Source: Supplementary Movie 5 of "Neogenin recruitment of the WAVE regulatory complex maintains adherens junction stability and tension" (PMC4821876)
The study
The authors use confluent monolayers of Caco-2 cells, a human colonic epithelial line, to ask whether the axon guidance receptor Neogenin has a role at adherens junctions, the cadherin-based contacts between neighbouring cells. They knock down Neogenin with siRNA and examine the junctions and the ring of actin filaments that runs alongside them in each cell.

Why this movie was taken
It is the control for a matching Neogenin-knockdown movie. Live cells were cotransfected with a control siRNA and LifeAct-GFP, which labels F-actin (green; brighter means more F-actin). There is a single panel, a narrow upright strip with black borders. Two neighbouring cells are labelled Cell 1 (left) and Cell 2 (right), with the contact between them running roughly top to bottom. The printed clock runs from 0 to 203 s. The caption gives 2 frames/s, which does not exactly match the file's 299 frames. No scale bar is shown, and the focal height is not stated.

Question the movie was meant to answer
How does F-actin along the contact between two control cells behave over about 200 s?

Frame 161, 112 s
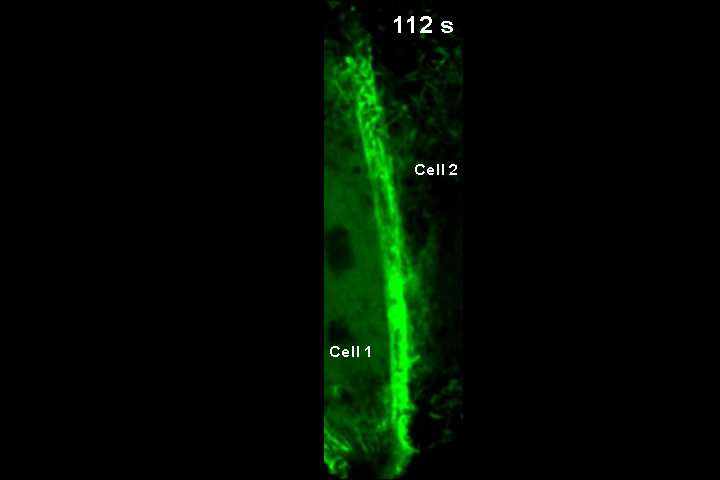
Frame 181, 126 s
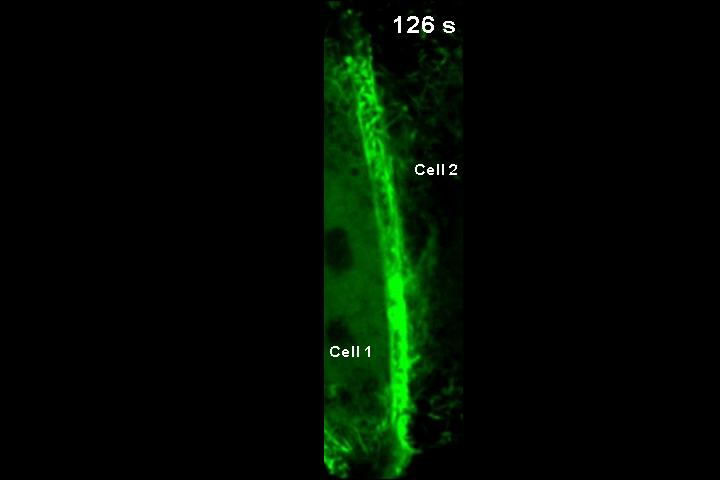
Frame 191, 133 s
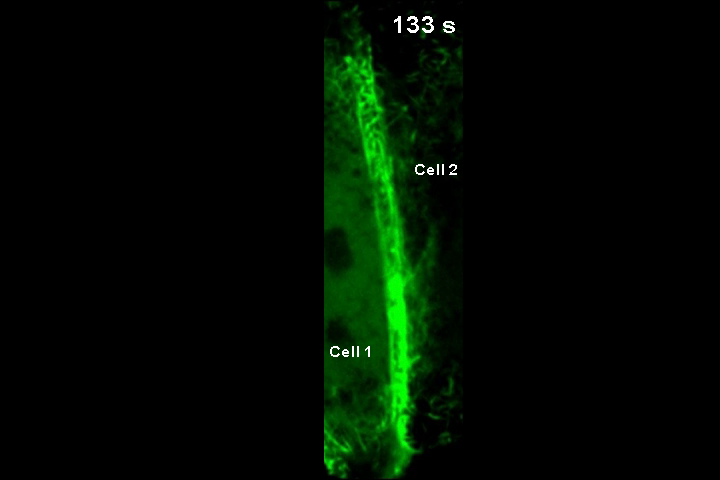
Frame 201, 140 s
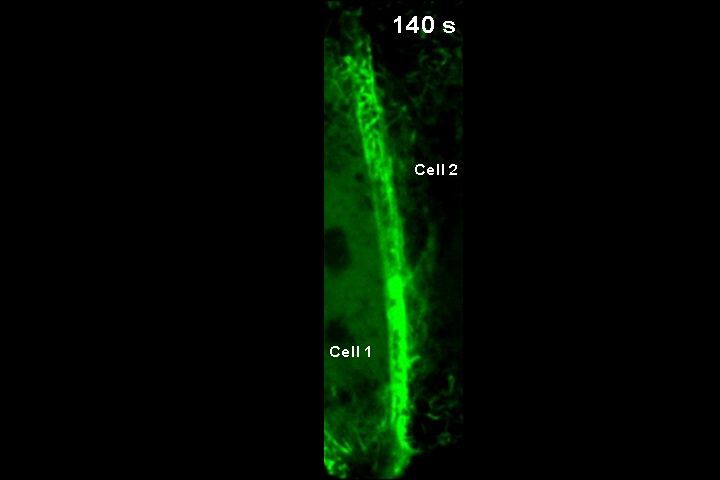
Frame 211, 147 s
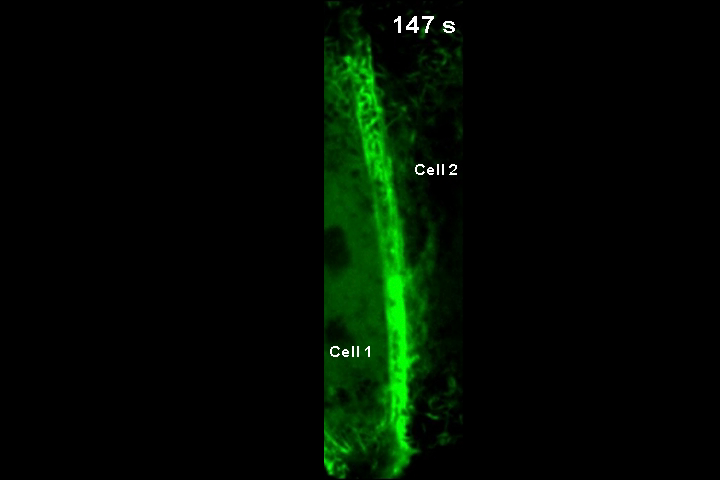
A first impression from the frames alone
Cell 1 gathers F-actin and shows extra belt-parallel strands opposite Cell 2's cleft. Frames show: from about 105 s Cell 1's haze condenses into a projection against the belt. By 147-175 s a thin strand runs beside the belt from that projection down to the persistent bright cluster, so two or three strands pass the cleft on Cell 1's side; the cluster also looks more clearly joined to the belt base. The notes treat the projection and cluster separately and do not mention this strand or its timing after the cleft deepens. Inference: Cell 1 may reinforce its side when Cell 2's bundle fails, a trans-junction mechanical response. Established knowledge: cadherin-catenin complexes can recruit actin under changed load, but no load is measured here.

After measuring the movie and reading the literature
Actin patch beside a loosening cell border
In the one control movie, a small patch of actin beside a cell border brightens about a minute after a notch opens in the neighbouring cell's side, but part of that gain is the border shifting sideways and the "extra strand" was partly there beforehand, so a repair response is not shown.

What cannot be shown comes first. There is one notch, at one junction, in one control movie. Load, myosin, vinculin and depth were not recorded, no repeat exists, and the test for actin gain beyond movement gave mixed answers. A response of Cell 1 to Cell 2 is untested.

Seen: each cell lays an actin cable along the contact. From 56-63 s a dark notch opens in Cell 2's side of the lower belt and is deepest near 161 s. From 105-119 s a small patch in Cell 1, about 20 px above the notch, brightens, and at 161-175 s a faint strand links it to a persistent bright cluster. So the first reader's picture is partly right.

The strand is not clearly new. A ridge on its course is measured at 0-28 s, before the notch, weakens at about 42-98 s, and returns without exceeding its starting strength. Erasing that early ridge makes the detector lose it, although the cluster's tapered top supplies part of it, and the detector misses faint strands placed beside an existing one. The cluster and the main Cell 1 cable are flat in brightness, though the cable is partly saturated.

The patch gain is smaller than it looks. In a fixed box it is 43%, but 18% if the box moves 2 px with the belt and 4% if 3 px. Following the belt edge at thresholds that pass a shift-only control leaves 5-19%. My earlier statement that the gain vanishes used a threshold that swallowed the patch, and I withdraw it. Results in favour of a response remain: upper Cell 1 levels show no such brightening (9 of 9, ratios 0.86-1.04), and edge-following gives 25-36% at y 408-414, level with the notch. Against: brightest-patch sampling there gives 0.95-0.97, and a separately registered grid gives no Cell 1 patch above 30% (0 of 31).

Notch first, patch about a minute later, fits a response. But their shared steps have no lag and both follow sideways belt movement, and fine contrast in lower Cell 1 halves, so focus may change. A belt-parallel arc also sharpens in Cell 2 where there is no notch.

The paper calls these rings stable and plots FRAP, not this. Tension-linked actin remodelling at cadherin contacts is known, and bundles can form from cortical meshwork in other cells. I infer ordinary remodelling on a moving contact, about 65%; a cross-junction response, about 13%. Z-stacks and one-sided ablation in two-colour mosaics would decide.

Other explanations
1. Cell 1 responds to the notch across the junction. Needs: order (ran: notch 56-63 s, patch 119 s, for); co-variation (ran: level rho 0.94, step rho 0.76, for); gain beyond movement (ran: mixed, 0.93-1.43); position at the notch (ran: patch about 20 px above it; y 408-414 mixed); repetition, load, myosin or vinculin, one-sided ablation (cannot be run). Against: co-variation has no lag and both signals also follow belt edge position (step rho -0.59 and -0.61), so shared motion is enough; strand partly predates the notch. About 13%.
2. Focus or z-shift revealing a lateral actin layer. For: fine contrast in lower Cell 1 halves, 89.6 to 42.1, while the upper region is stable. Against: belt holes stay resolved. Untestable without z. About 17%.
3. Bleaching, display saturation or repeated frames: Cell 1 steady at 60-62; saturation hides any belt gain; repetition only coarsens timing. About 5%.

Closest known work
Nearest opened: PMC4661603 (passages): tension at cadherin junctions recruits vinculin, VASP and zyxin and reorganises F-actin. Same: actin remodelling at contacts. Differs: no one-sided bundle defect and neighbour response.
PMC4821876 (opened): the same movie, stated stable; parallel cables and turnover.
PMC12669973 (opened, passages): review; bundles run parallel to contacts and are remodelled under force. General.
PMC11888364 (opened, passages): actin reorganises under tension at Drosophila tricellular junctions via Fimbrin. Different site and system.
PMC7877910 (opened, passages): cortical meshwork reorganises de novo into bundles by myosin pulses in migrating U2OS cells and MEFs; also cites transient cortical actin condensations in epithelia. Closest for transient patch and strand sharpening; differs in cell type and location.
Rho-flare junction repair: recalled only; two searches did not return it. Left as new: only a single, unexplained order of notch then patch.

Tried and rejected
Whole-panel drift correction (regions move differently). Edge-following at threshold 130 (absorbs the projection) and 210 (fails shift-only control), a check. Edge tracker values at y 384-394 in a check. Prominence-based strand fraction against notch area (rho -0.12): no positive control, so not used as proof. Level correlations as proof of response: slow trends shared with belt position. Registered sham grid fails to show the projection gain that fixed sampling shows, so it cannot by itself exclude a gain. Two of 31 Cell 2 patches gained 38-42% without this notch nearby (y 300, 350). Synthetic-strand test shows limited sensitivity beside existing ridges.

